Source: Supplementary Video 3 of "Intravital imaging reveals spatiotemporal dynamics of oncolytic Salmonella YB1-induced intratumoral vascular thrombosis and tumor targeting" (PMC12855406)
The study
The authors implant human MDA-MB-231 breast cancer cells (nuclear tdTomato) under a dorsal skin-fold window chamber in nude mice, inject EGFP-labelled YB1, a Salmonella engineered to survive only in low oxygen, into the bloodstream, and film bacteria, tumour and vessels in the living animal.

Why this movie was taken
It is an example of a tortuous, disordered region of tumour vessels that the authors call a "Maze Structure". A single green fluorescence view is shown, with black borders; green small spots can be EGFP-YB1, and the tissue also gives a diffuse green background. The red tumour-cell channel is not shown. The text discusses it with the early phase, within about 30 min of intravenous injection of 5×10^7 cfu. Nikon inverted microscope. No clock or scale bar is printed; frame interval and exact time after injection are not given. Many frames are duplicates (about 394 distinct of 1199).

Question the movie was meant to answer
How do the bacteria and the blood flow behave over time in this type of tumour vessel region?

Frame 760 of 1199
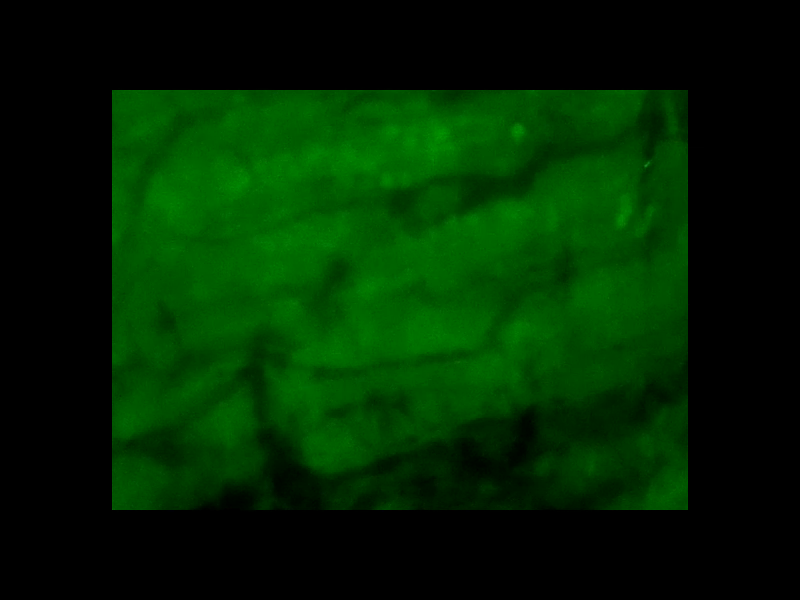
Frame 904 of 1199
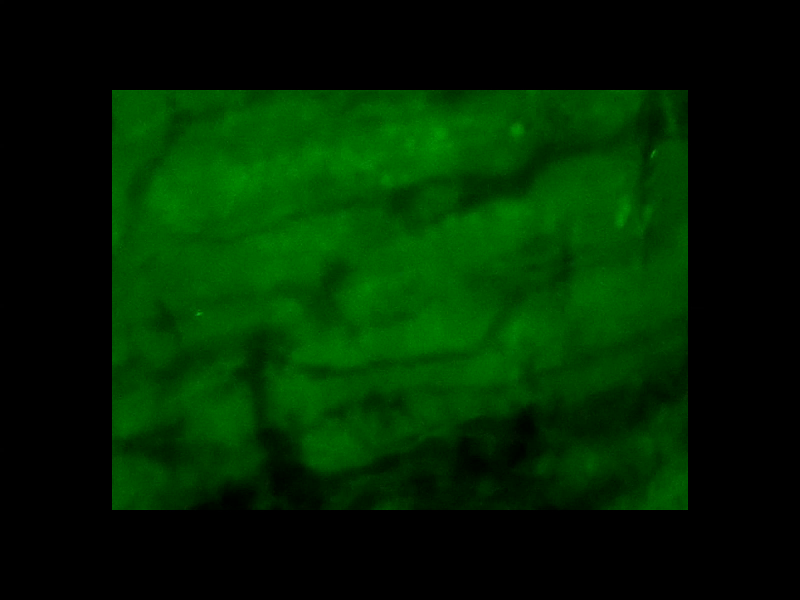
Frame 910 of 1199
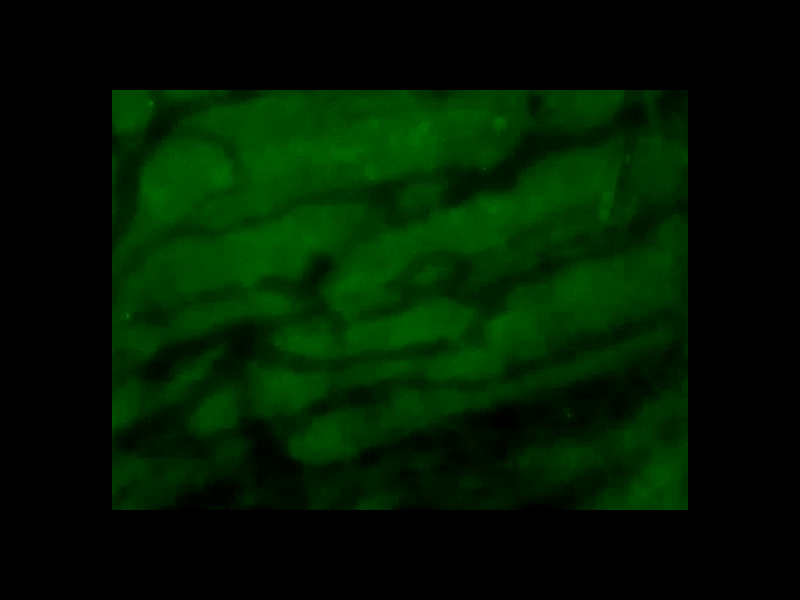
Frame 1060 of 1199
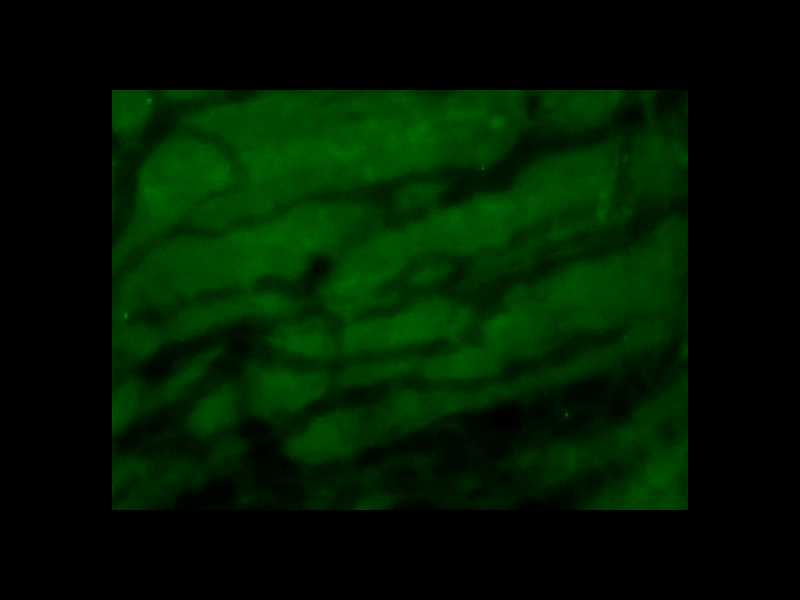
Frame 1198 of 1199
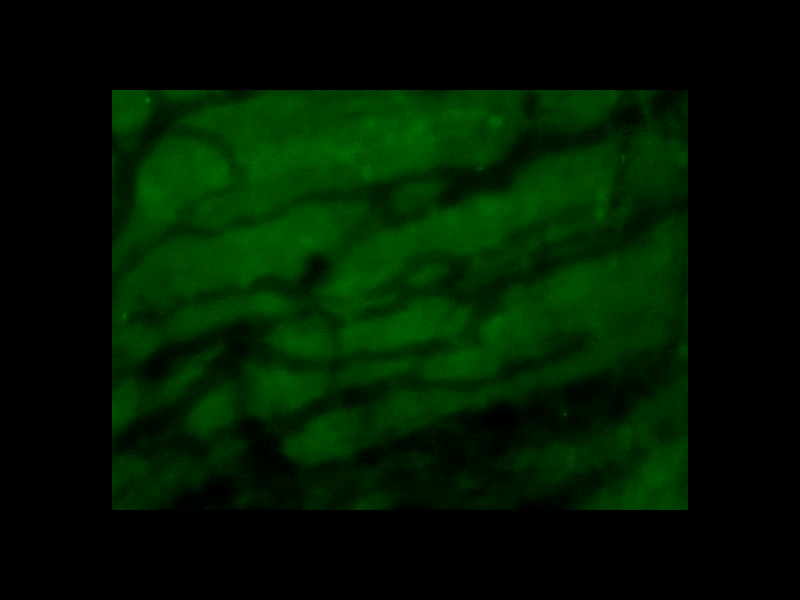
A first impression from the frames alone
A red-cell column retreats in a nearly still network, with a probable YB1 at its end. Seen: from about 950 the dark, haemoglobin-filled column shortens from one end only. The vessel beyond it becomes about as bright as the tissue, and the parallel vessels keep their columns. A faint spot lies just beyond the column's end at about 985-995, at 1060 and at 1093-1115, then is lost by about 1129 while the column keeps shortening. Inference: one bacterium probably sits in the plasma behind the last red cells and moves with that boundary. Red cells could be draining back, plasma could be entering through a leaky wall or side opening, or the vessel could be closing from that end and squeezing blood out. These have different consequences: a plasma-filled segment could still carry bacteria without red cells, while a closed one could trap them or push them out. The loss of the spot could be a depth change, fading or exit from the lumen.

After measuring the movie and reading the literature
Bacterium-like spot rides a retreating red-cell column
In one small tumour vessel where the blood has nearly stopped, a column of red cells withdraws slowly from one end, and a bright dot that may be a single bacterium is seen at the column's edge in about half of the frames while it retreats.

What cannot be tested comes first: the clip has no plasma tracer, endothelial label, depth stack, clock or scale. Cause, lumen state and the identity of the spot therefore remain inferences, and everything below rests on one vessel and one spot.

When blood stalls in tumour vessels, red cells and bacteria need not stay where they are. In the last clip one narrow vessel empties of red cells from one end. The boundary between the dark column and tissue-bright vessel travels about 84 px between frames 957 and 1179, at 0.27-0.46 px per file frame, while drift is at most 1.5 px and other vessels keep their columns. The splice lies before the event.

A small spot sits at this boundary. It is bright enough to measure in 40 of 84 kept frames between 979 and 1145, and in all 40 it lies within 4.3 px of the boundary (SD 1.5) while both move about 50 px. With weak peaks included the agreement is looser (SD 5.8 px), and in 3 of 8 checked frames the spot is elongated. It returns at 1133-1141, so the first reader's loss by 1129 is wrong. A single EGFP bacterium fits, but no marker proves it.

Is the column sliding as a body? One feature inside it moves the same way at -0.48 px per frame, well above flank and shuffled controls. Against this, lagged correlation scarcely preferred motion over rest and gave mixed signs, and interior darkness rose about 10% for a time, so I favour displacement at about 0.65, not more. In 2 of 3 earlier clips signals cross what is probably this vessel the other way and more than ten times faster; the third shows nothing above controls. Reversal in a stalled network is a reasonable, untested cause. A vessel closing from its far end would look much the same.

Column retreat appears in 1 of 5 other movies (Video 2), without a spot at its end; the spot at the front appears in 0 of 5. Video 1 shows break-up beside a dense mass, normal vessels in Video 4 only gaps that rejoin, and Videos 5 and 6 were only screened.

The passages I read of the source discuss entrapment, coagulation and flow stop; Figure 5B stops before this clip, and Figure 4 is a cartoon. Simulations of 1-um particles held between red cells are the nearest opened physics. The retreat is real; the riding bacterium is a single probable case of a known kind.

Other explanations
1. Vessel closing from the far end and squeezing cells out (about 0.25 as driver): also moves the interior leftwards; not excluded. Plasma and a collapsed lumen both look tissue-bright, and the far end is at the image edge. The spot's off-axis position does not decide it.
2. Plasma entering from a leaky wall or side branch: not separable without a tracer.
3. Column compacting or eroding from its end, clot-like (about 0.15): against it, no lasting rise in interior darkness and the moving feature; for it, the transient 10% rise and the weak lagged correlations.
4. Focus change or drift (about 0.03): fixed spot and other vessels stay sharp, drift <=1.5 px, front is sharp and monotonic.
5. Splice, display or bleaching: rejected; the splice precedes the event and mean intensity only falls from about 25.5 to 24.5.
6. Spot is a sharpening artefact of the edge (about 0.1): peaks of 10-23 come and go while the edge stays at about 4-6, but 3 of 8 widths are elongated.
7. Spot is a leukocyte, platelet or debris (about 0.2): no marker.
8. A bacterium swimming in the plasma beside the edge: not excluded.

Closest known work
Nearest opened: PMC5511268 (passages): simulations in which 1-um particles are caught in plasma gaps between red cells in capillaries and travel at red-cell speed. Same: a bacterium-sized particle moving with red cells. Differs: simulation, steady forward flow, gaps between cells. What is left as new is one in vivo example at the trailing edge of a retreating column.
PMC12855406 (source, opened in part): same movie; reports entrapment and flow stop.
Search abstracts only, not opened: PMC7668105 (abnormal tumour vessel layout biases haematocrit), PMC2724709 (Salmonella invasion with haemorrhage via TNF-alpha), PMC2394288 (drug-induced tumour stasis).
Fluctuating or reversing flow and plasma-only segments in tumours are established knowledge; no primary paper on them was opened, so the search does not prove absence.

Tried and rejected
Focus, drift, splice and bleaching as causes. Lagged correlation of the interior did not confirm motion; the line search did, and both are reported. Spot offset with weak peaks included: SD 5.8 px, n=55; with peaks >10: SD 1.5 px, n=40. Earlier-clip kymograph failed on memory and was rerun. Clip 3 flow direction: no signal above controls. Video 1 as a repeat: rejected. Second slow boundary at s about -180 seen, not pursued.

